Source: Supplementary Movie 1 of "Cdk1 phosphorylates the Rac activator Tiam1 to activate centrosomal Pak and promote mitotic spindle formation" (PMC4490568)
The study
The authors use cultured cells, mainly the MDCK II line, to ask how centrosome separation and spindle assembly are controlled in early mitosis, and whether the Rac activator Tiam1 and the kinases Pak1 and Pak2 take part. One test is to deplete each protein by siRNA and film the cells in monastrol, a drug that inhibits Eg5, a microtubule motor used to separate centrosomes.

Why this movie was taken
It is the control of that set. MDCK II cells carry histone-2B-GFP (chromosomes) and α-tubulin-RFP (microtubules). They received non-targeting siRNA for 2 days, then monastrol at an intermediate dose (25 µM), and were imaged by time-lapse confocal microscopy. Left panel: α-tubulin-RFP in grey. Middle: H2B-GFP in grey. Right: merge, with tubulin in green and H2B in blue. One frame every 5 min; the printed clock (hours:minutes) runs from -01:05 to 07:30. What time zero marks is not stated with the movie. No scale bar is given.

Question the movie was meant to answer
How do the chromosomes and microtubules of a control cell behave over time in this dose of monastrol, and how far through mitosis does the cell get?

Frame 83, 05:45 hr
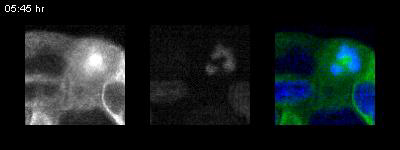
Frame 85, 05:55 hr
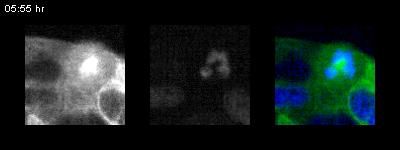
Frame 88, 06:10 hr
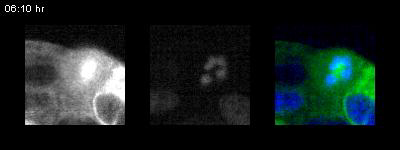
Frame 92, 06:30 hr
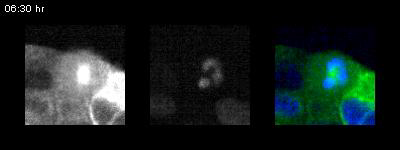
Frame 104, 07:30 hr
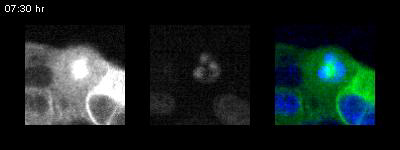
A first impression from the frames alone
The monopolar aster stays elongated for about an hour late in arrest, then shortens without becoming bipolar. Seen: from about 05:50 to 06:50 the tubulin focus is drawn out along the axis from free edge to cell interior, while chromatin lies mainly as a curved band along one flank. Its axis turns slightly by 06:20-06:30, and it is rounder by 07:00-07:30. Earlier elongations (00:50, 02:05, 02:20-02:30, 03:20-03:35) were shorter and lay along varying axes. Known: monastrol weakens Eg5, and opposing forces decide whether poles part. Inference: the poles may separate below resolution and be pulled back, so the arrest would be a dynamic balance with repeated failed attempts rather than a static block. A tilted aster or bundled microtubules could look the same.

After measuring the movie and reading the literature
Arrested cell's microtubule star looks briefly oval
In one control cell blocked in division by monastrol, the microtubule star looks somewhat oval for about an hour, roughly in line with its uneven ring of chromosomes, and the movie cannot show whether its poles were parting.

This is one control cell and one episode. It enters mitosis, forms a single microtubule aster and stays arrested, ringed incompletely by chromosomes, until the film ends. Did its late oval shape record poles trying to separate? The decisive tests, marked centrosomes and depth, cannot be run here, so the cause stays untested.

What is seen: in 14 of 14 frames from 05:50 to 06:55 the aster is oval, mean aspect ratio 1.45 against period means of 1.18-1.36 elsewhere. A round aster with this pixel noise would read about 1.05. A threshold-free measure gives a smaller difference in the same direction.

What counts against a distinct stretch and relapse: the nominal first two frames are the roundest of the late phase, a similar oval appeared 15-30 minutes earlier, and afterwards the aster stays oval on the same axis. The long axis is close to its median for the rest of the movie, although about half a micrometre longer than in neighbouring periods. With the slow rise through arrest removed, so high a run is unremarkable (p=0.48).

Did the poles part? Two foci about 2.7 um apart could give this shape. I see no two-peaked profile, but that says little: my test finds peaks in all 21 measured Pak2 and Tiam1 spindle frames, yet misses simulated wide foci at 2.7 um entirely. It excludes only a clear in-plane bipolar spindle. The Pak1 cell, with poles apart in prophase, likewise shows a single compact focus for half an hour. A two-focus fit does not single out this episode.

The orientation is more telling. Over 89 frames the aster's axis lies a median 18 degrees from the chromatin's axis, closer than in any of 73 time-shifted comparisons; in the window it is 19 degrees (5% of shifts as small). Chromosomes of a cell becoming bipolar should line up across the pole axis, not along it. I therefore favour one uneven figure of microtubule bundles and chromosomes that fluctuates in shape (about 60%; bundles are inferred). The agreement is lost in the last seven frames, and the degree of ovalness hardly follows the chromatin. Tilt is not supported: ovalness tracks neither movement nor brightness. True partial separation remains at about one in five.

The paper scores only metaphase entry within 120 minutes and does not discuss this period. Reversible separation under Eg5 inhibition is published for G2 cells, and opposing forces for Eg5-independent spindles. With no repeat testable in the other three movies, interest is low.

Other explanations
1. Real partial pole separation and return (first reader), about 20%. For: two equal round blobs 8.5-9 px apart (about 2.7 um; 0.30 um/px from Supp. Fig. 7e bar) would give AR 1.45 (simulation); 25 uM is intermediate, about 10% of fixed controls are bipolar and about 40% of filmed controls reach metaphase; long axis modestly longer than in neighbouring periods. Against: axis roughly parallel to chromatin; two-Gaussian fits are favoured at least as often when the aster is rounder (12/15 in 26-40 v 7/10 in 88-97), same fitted separation 8.6 px; no return to round. NOT evidence against: the absence of two peaks. My test misses wide blobs at 8.5 px (0% detected) and half of those at 12 px (49%), though it finds 100% at 16 px, about 5 um. It only excludes a clear bipolar spindle lying in the image plane.
2. Changing tilt of a fixed close pair, about 10%. For: the cell moves in the window (aster 8 px left, about 8-11 px down); the Pak1 cell shows a compact focus can hide pole geometry. Against: AR does not follow aster movement (rho -0.03 and -0.05) or peak brightness (0.08, 0.13); long and short axes rise together (rho 0.43, 0.53), more like focus changes.
3. Chance or measurement fluctuation alone, about 10%: p=0.48 detrended; but AR clearly exceeds simulated pixel noise. Focus change is not modelled there.
4. Clipping as whole cause: rejected; survives 40, 50, 60% thresholds in the merge (1.41, 1.45, 1.47).

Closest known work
Nearest: PMC7262599 (opened, passages): pole separation is reversible when Eg5 is inhibited; differs - G2-arrested U2OS, intact nucleus, tracked poles. Left as new would be partial, temporary separation late in a mitotic monopolar arrest, which this movie does not show.
PMC4490568 (source, opened): arrest, intermediate-dose escape, close centrosome pair in a fixed monopole; no shape dynamics.
PMC9393730 (opened): live RPE-1, STLC keeps spindles monopolar and collapses 78% of metaphase spindles; no partial excursions in passages read.
PMC5509784 (opened, passages): residual separation forces (Eg5/Kif15) against astral forces; the force-balance idea; no aster fluctuations in passages read.
PMC12871229 (opened, passages): mostly parallel bundles in Eg5-inhibited monopoles; no time course.
PMC4081566 (search hit, not opened): kinetochore attachments in monastrol monopoles.
No paper plotting aster aspect ratio through long monastrol arrest turned up in 10 searches of titles and abstracts, which is a limited search.

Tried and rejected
Tilt as the favoured cause (my first draft): demoted after its predictions failed. Absence of two peaks as evidence against separation (my first draft): withdrawn, the test is blind at 2.7 um. Saturation as whole cause: rejected. Pixel noise alone: rejected. Some one-Gaussian fits diverged (79, 95), so FWHM values were not relied on. Brightness as driver: AR-peak r=0.02. Naive shuffle (0 of 20,000) ignored autocorrelation and window choice; replaced by surrogates.

